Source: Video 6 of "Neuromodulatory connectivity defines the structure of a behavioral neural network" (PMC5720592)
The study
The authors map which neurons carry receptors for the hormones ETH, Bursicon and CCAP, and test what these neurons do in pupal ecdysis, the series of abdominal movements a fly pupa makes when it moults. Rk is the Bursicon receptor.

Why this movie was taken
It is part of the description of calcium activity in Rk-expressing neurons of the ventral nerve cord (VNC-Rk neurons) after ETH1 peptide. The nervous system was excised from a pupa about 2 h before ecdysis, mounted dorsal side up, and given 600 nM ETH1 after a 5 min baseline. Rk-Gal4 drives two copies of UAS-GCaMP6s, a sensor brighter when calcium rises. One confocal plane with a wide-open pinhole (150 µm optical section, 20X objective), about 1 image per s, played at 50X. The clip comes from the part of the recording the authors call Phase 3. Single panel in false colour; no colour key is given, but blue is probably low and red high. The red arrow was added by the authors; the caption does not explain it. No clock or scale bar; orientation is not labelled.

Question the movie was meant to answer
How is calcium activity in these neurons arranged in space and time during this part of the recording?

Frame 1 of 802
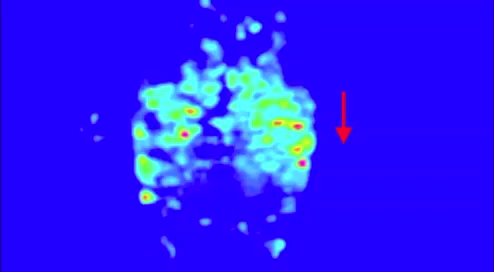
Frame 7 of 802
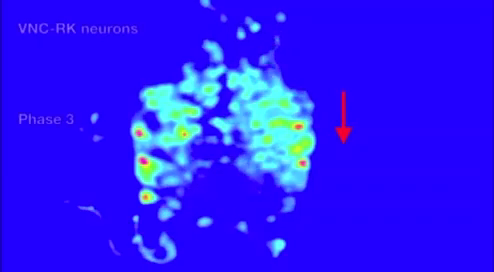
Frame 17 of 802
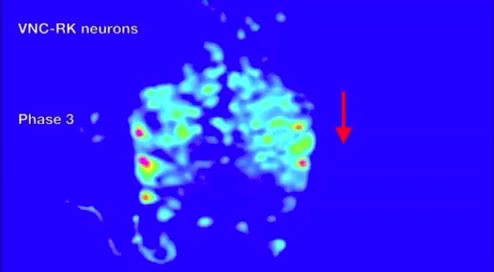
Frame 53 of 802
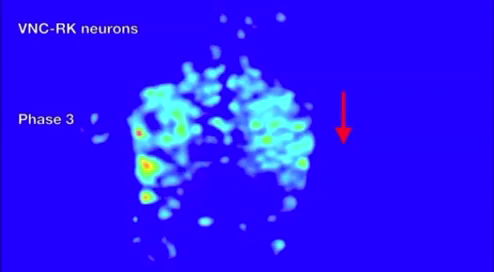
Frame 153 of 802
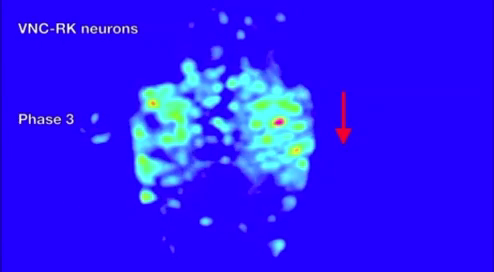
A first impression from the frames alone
A peripheral process drops below its resting level after activity moves on, then recovers before the next motif. The notes describe this process as brightening with tail-end tissue. The close-ups also show the reverse phase. It is long and bright at 252-269, 453-458 and 633, then smaller and dimmer than in ordinary lulls at 283-298, 477-481 and 649-686, when the paired lateral somata or the far profile are active. It is dim again at 7-23, in the opening bout, and at 778-801, after a short bout. It has already recovered at 46-53 and 709, before the medial motif cell surges. The oval body beside it stays almost constant, which argues against focus or gain change. Falling below the lull level suggests active suppression (inhibition from the later group, or an after-hyperpolarization) and not just loss of drive. Its early recovery could report returning excitability. An exception is 183, where the pair flares and the process stays fairly bright, so the pair's firing alone may not cause the dip.

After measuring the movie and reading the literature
Side process pauses after bursts, not below rest
A thin, calcium-reporting strand beside a fly pupa's nerve cord goes dim after most bursts of network activity and then brightens again, but in a Phase 1 clip, apparently of the same preparation, it is almost never visible, so the dim phase is probably the off phase of a rhythm and not a drop below true rest.

What cannot be tested comes first: the opened clips contain no pre-ETH baseline, no raw intensities and no electrical or drug data. True rest and the cause of the dimming therefore remain open.

The dimming itself is real. In this one preparation, 9 of 11 troughs that follow a process peak fall below the lowest of five lulls, and 4 are deep; two troughs (145 and 217) do not qualify. Raw green is 159-180 in lulls, 79-90 in the large dips and 231-240 in bursts. The oval body does not share the change (r -0.02) and the cord halves register to within 0.65 px. Clipping of low values exaggerates the depth. Lulls are not a fixed baseline either, as some are partway to dip level. Recovery before the medial surge is seen at the cited frames.

The phrase 'below its resting level' is not supported. In Video 5, apparently the same preparation, the process cycles 17 times and 15 of 17 troughs are below green 79; it follows its own side and opposes the other. In Video 7, Phase 1, it is above zero in 10 of 307 frames. If the dimmer Phase 1 oval reflects gain, the corrected process never reaches dip level. If it reflects a constant offset, the upper limit of its median is 78, about equal to the dips. Thus Phase 1 is below or about at dip level, not near lull level. The best reading is an elevated ongoing signal with an off phase, at about 65%.

The cause is untested. Falling general drive alone does not easily explain the low process at 649-655, when overall activity is high. Later-active groups correlate negatively with the process, which permits inhibition. But the far lateral profile leads the fall in only 4 of 10 events and does not predict trough depth in fixed windows. The upper lateral cell leads in 8 of 10, yet is not correlated overall, as the reader's exception at 183 suggests. Dependence on own peak is also marginal (p 0.056), and other tissue dips too.

The paper shows the structures in Fig. 5A without comment and plots whole-cord or other ROI signals. Known burst-pause models in ecdysis and late inhibitory larval cells make a post-burst pause unsurprising. New here is only the description of one process in one preparation.

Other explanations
1. Active inhibition by later groups (about 25% as a contributor). Needs transmitter block or voltage recording: not possible here. Against: the far-side lateral profile rises before the process falls in only 4 of 10 scorable events, ties in 1 and follows in 5. In a fixed 50-frame window it does not predict trough depth (rho -0.44, p 0.18; partial on own peak -0.21). For: negative correlation with the far profile (r -0.49, circular-shift p < 0.001) and the posterior body below the pair (r -0.40, p 0.035); far-profile beta -0.70 in a joint fit, R2 0.73. The upper lateral cell rises first in 8 of 10 events and the posterior body in 6 of 9, with 1 tie and 2 later. But the upper cell has r -0.12, p 0.56, and one event (389) shows no scorable rise in any of the three. The posterior body predicts trough depth in the fixed window (rho -0.67, p 0.023; partial -0.45), uncorrected for six structures tested. Rho -0.81 for the far profile used windows that were longer for larger events and is not used.
2. After-hyperpolarization or burst reset (about 25% as a contributor). Needs voltage recording. For: deeper troughs after larger own peaks (rho -0.59, p 0.056, n 11). Against: the 749-773 cycle has a moderate peak (0.60) and a deep trough (0.13), while 547-577 with the same peak reaches only 0.24.
3. Loss of shared drive only (about 35%). For: process follows whole-field activity (r 0.53, p 0.011), and other early-active tissue also dips (19 of 370 tiles qualify, process included). Against: at 649-655 whole-field activity is 1.0-1.18 but the process is 0.18-0.19.
4. Focus, movement or gain (about 5%). Against: stable oval and registration, mixed-sign map. Clipping does exaggerate depth.
5. Splicing (under 2%): no repeated block in the similarity matrix.
6. A true undershoot below rest (about 10%): allowed only if Phase 1 is not the relevant rest or the clips differ in offset or focus.

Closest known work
Nearest overall: PMC5720592 (source, opened passages and figures): phasic, out-of-phase and ramping Rk calcium in ETH-driven activity; no trace of this process.
Nearest for the burst-pause idea: PMC8716061 (opened passages): isolated-CNS ecdysis calcium in CCAP neurons and motoneurons; its model includes reciprocal inhibition and a slow potassium current that delays the next burst. Different cells, no undershoot test in passages read.
PMC4559423 (opened passages): larval GVLI neurons, putative inhibitory premotor cells active behind the motor wave and proposed to end bursts. Different stage and cells.
PMC4637366 (opened passages): fictive waves and left-right asymmetry in isolated larval CNS; no such undershoot in passages read.
PMC8331185 (opened passages): pupal muscle imaging.
PMC12088524 and PMC10239822: search openings only; possible mechanisms.
Left as new: only the description, in one preparation, of this one process dimming after 9 of 11 Phase 3 peaks and following its own side in Phase 2.

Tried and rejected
- Movement or focus: oval and cord stable.
- Splicing or repeated frames: none in similarity matrix.
- LUT error: raw green agrees.
- Uniqueness: 19 of 370 tiles meet the same dip rule, some far from the process.
- Far profile as trigger: leads in 4 of 10; fixed-window rho not significant.
- Right-minus-left balance as driver: r -0.05, p 0.86.
- Variable-window trough correlations: confounded by window length.
- Event ordering in a check had amplitudes near zero where the maximum fell at the window start; replaced by local baselines in a check.
- Firm 'Phase 1 lies below the dips': narrowed, since a constant-offset correction gives a median of 78 against 79.
- First registration script failed and was rerun. Real seconds not assigned, as playback rate was not checked.

